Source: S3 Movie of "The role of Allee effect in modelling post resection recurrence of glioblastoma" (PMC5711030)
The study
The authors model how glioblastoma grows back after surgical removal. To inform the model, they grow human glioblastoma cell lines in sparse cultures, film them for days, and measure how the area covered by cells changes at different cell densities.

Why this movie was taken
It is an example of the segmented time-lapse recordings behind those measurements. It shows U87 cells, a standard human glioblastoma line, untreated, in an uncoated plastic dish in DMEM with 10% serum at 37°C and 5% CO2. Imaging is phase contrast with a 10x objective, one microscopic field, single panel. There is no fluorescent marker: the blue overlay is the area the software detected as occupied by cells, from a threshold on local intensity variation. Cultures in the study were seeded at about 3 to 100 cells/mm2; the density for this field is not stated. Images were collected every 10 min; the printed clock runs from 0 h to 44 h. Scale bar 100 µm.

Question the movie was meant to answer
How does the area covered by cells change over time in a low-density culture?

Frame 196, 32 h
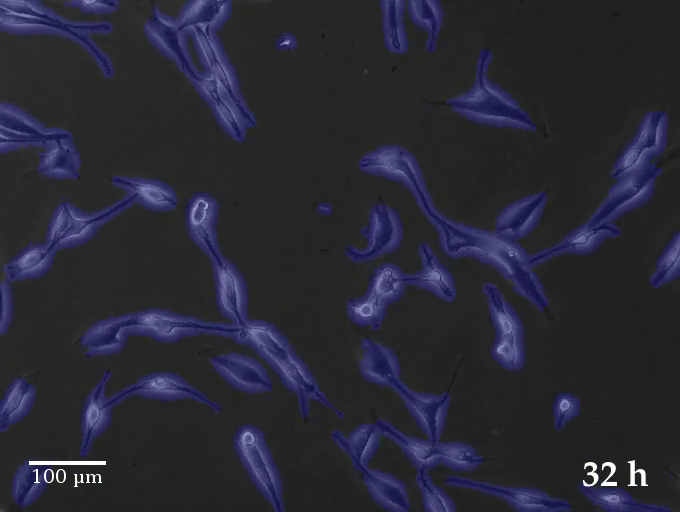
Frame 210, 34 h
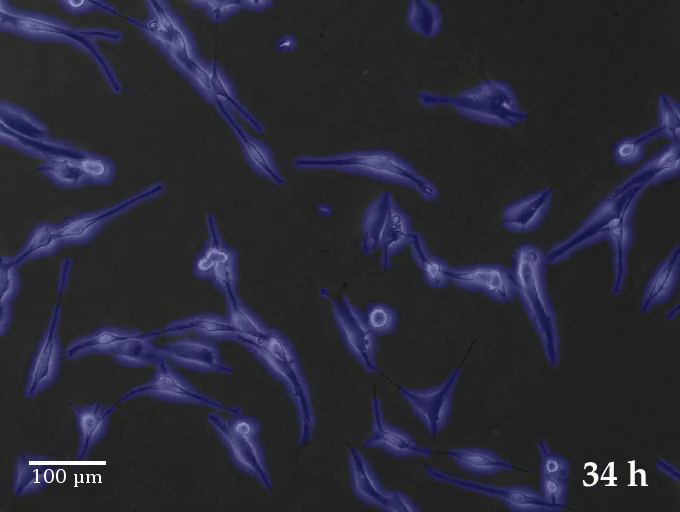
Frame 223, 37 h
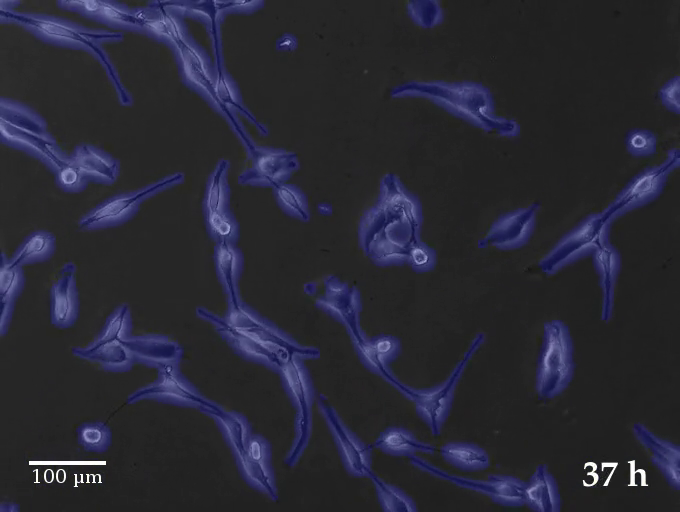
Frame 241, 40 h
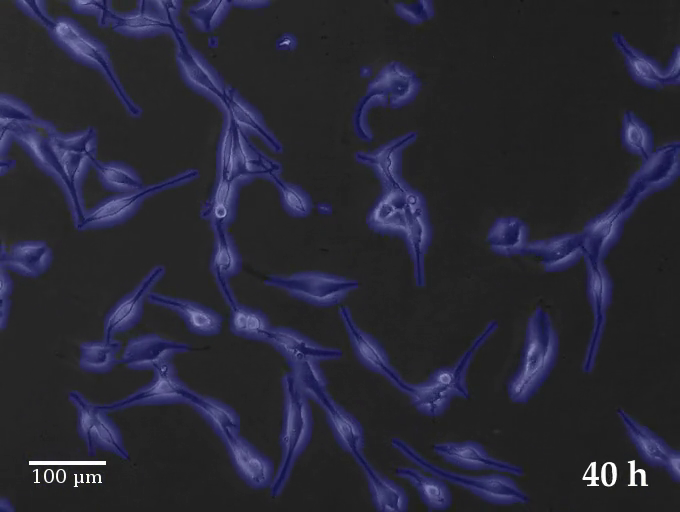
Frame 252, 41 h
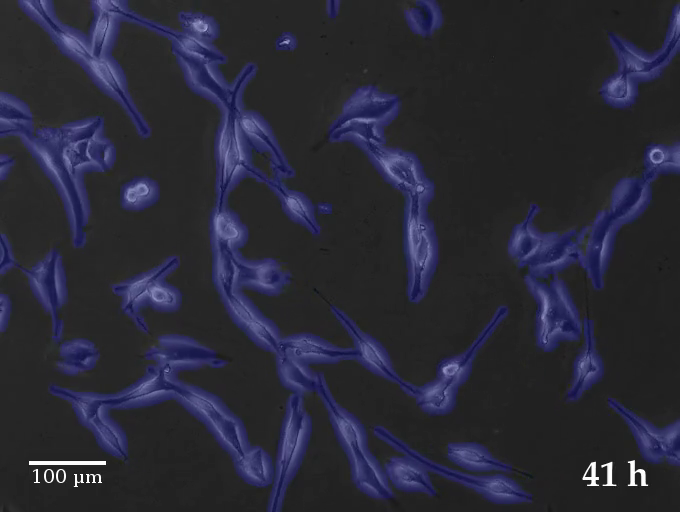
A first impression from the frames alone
Possible multipolar or unequal division leaving a small bright body in the chain. The notes read this as a cell that pinches into lobes and becomes two spindles. Close up, it is already unequally lobed near 32 to 33 h, and at about 34 h it seems to have three bright lobes, while a flat process still extends above and below. By 37 h two spindles lie end to end with a small bright ring between them. The ring persists at their junction until about 40 h and is no longer distinct by 41 h. Three lobes, then two spread cells and one small round body, could mean a tripolar or strongly unequal division with an undersized product. Multipolar mitosis is known in cancer lines, but has to be shown here. Persistent blebbing, an overlying cell or a shed fragment could look alike.

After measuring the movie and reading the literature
Large glioblastoma cell perhaps splitting into three
One unusually large rounded glioblastoma cell divides on top of a neighbour and seems to leave two spread cells and one small round body, but it is the only such case among six divisions followed, and phase contrast alone cannot prove a three-way split.

What cannot be settled comes first. The movie has no DNA or spindle label, so neither a tripolar spindle nor chromatin in the ring can be tested. An automatic body count missed one of two known daughters in a control, so counting is by eye. Of six divisions followed, one looks three-way; four gave two cells and one is unclear.

The first reader saw a bright cell at the top of a chain break into lobes and leave two spindles with a small ring between them. Without the overlay the event is there, with corrections. While rounding, the cell carries a small side lobe (193-200) that disappears: by 201-203 it is a single ring. The lobing at 32-33 h is therefore not cleavage. The cell is large, 15.0-15.5 pixels (about 20 um), against 12.0-13.5 for four others and 15.5-17 for one. Cleavage begins at 207-208 and three lobes show at 209-211.

The flat process above and below belongs to a neighbour that lies under the lobes and comes out above by 216-218. Its crossing is hidden and inferred. The right lobe spreads into the lower spindle; the left becomes a doublet, then a middle spindle with a ring at its end. Removing the neighbour leaves three bodies from one cell.

The ring is 9.4 +/- 0.5 pixels over 225-248, about 23% of this mother's volume, but the same size as rings in a doublet elsewhere and as three other long-lasting rings. Elsewhere one doublet member flattens while the other stays a ring on its end. The ring lasts to 251, then broadens against the spindle; whether it spreads separately or rejoins is unresolved.

A three-product division is the best single reading at about 40%. Bipolar division with a bleb (28%), or with a late-spreading daughter and a miscounted neighbour (25%), together are more likely. The other large cell passed through a triangular shape and gave two cells, and another furrowed at 70 but showed one outline by 73; both warn against reading lobes as products.

The paper analyses covered area only. Fig 2A shows this field at 40 h with the ring visible and unmentioned. Multi-daughter, unequal and re-fusing divisions are established in other lines. GBM1 gave no comparable long-lived ring, a weak comparison. One ambiguous case of known behaviour merits low interest.

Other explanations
(a) Bipolar division with a large persistent bleb or anucleate bulge on one daughter, about 0.28. For: the ring separates late from one lobe, always touches that spindle and broadens with it at 252; the mother itself carried a transient lobe at 193-200. Against: steady 9.4 px size for about 4 h, smooth closed ring, round lobe still visible at 258-264.
(b) Bipolar division in which the ring is an ordinary daughter that stayed round, the lower spindle is the other, and the middle spindle is a neighbour miscounted through the overlap, about 0.25. For: one other doublet (184-201) shows exactly one member flattening while the other stays a 10 px ring at the spindle's end; a ring also sits on a chain tail at 105-126. Against: no spare neighbour is seen entering.
(c) Passing cell or debris, about 0.05. Against: the ring arises from the left lobe at 222-224 with no arrival seen.
(d) Artefact of overlay, display or compression, about 0.02. Against: visible frame by frame in the red channel.

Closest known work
Nearest: PMC3382600 (opened, passages). HeLa cells divide into three or more or unequal daughters, with some later re-fusing, scored by visible daughters. Same kind of readout; differs in mechanical confinement and line.
PMC3071733 (opened, passages): tripolar metaphases gave three daughters, or two of three fused; untreated HK2 controls had 2.37% multipolar divisions. Differs in labelled tubulin, chrysotile and line.
PMC2289843 (opened, passages): multipolar mitoses with unequal chromosome segregation in WiT49, SW480 and HEK293.
PMC6721694 (opened, passages): polyploid MGC-803 and MCF-7 cells, controls included, sometimes divide multipolarly, a possible parallel to the large mother.
PMC6046144 (search abstract only): drug-induced mitotic catastrophe in U87.
Left as new: only one possible, unlabelled example in untreated U87. My searches covered titles and abstracts of open papers and did not find one.

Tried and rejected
The automatic width-profile count failed its positive control and is not used. First ring fits used a wrong sheet scale for the target; redone in a check. A full ring detector returned no output and an import test failed; a faster version worked, but it tracks rings only when round and sampled every 3 frames. Lobe diameters at 209-219 are not used because the lobes are not circular. Dropped: lobes at 193-200 as cleavage, since the cell re-rounds; 'undersized' as an absolute statement; any link between large size and three-way division, since it holds in only 1 of 2 large mothers.

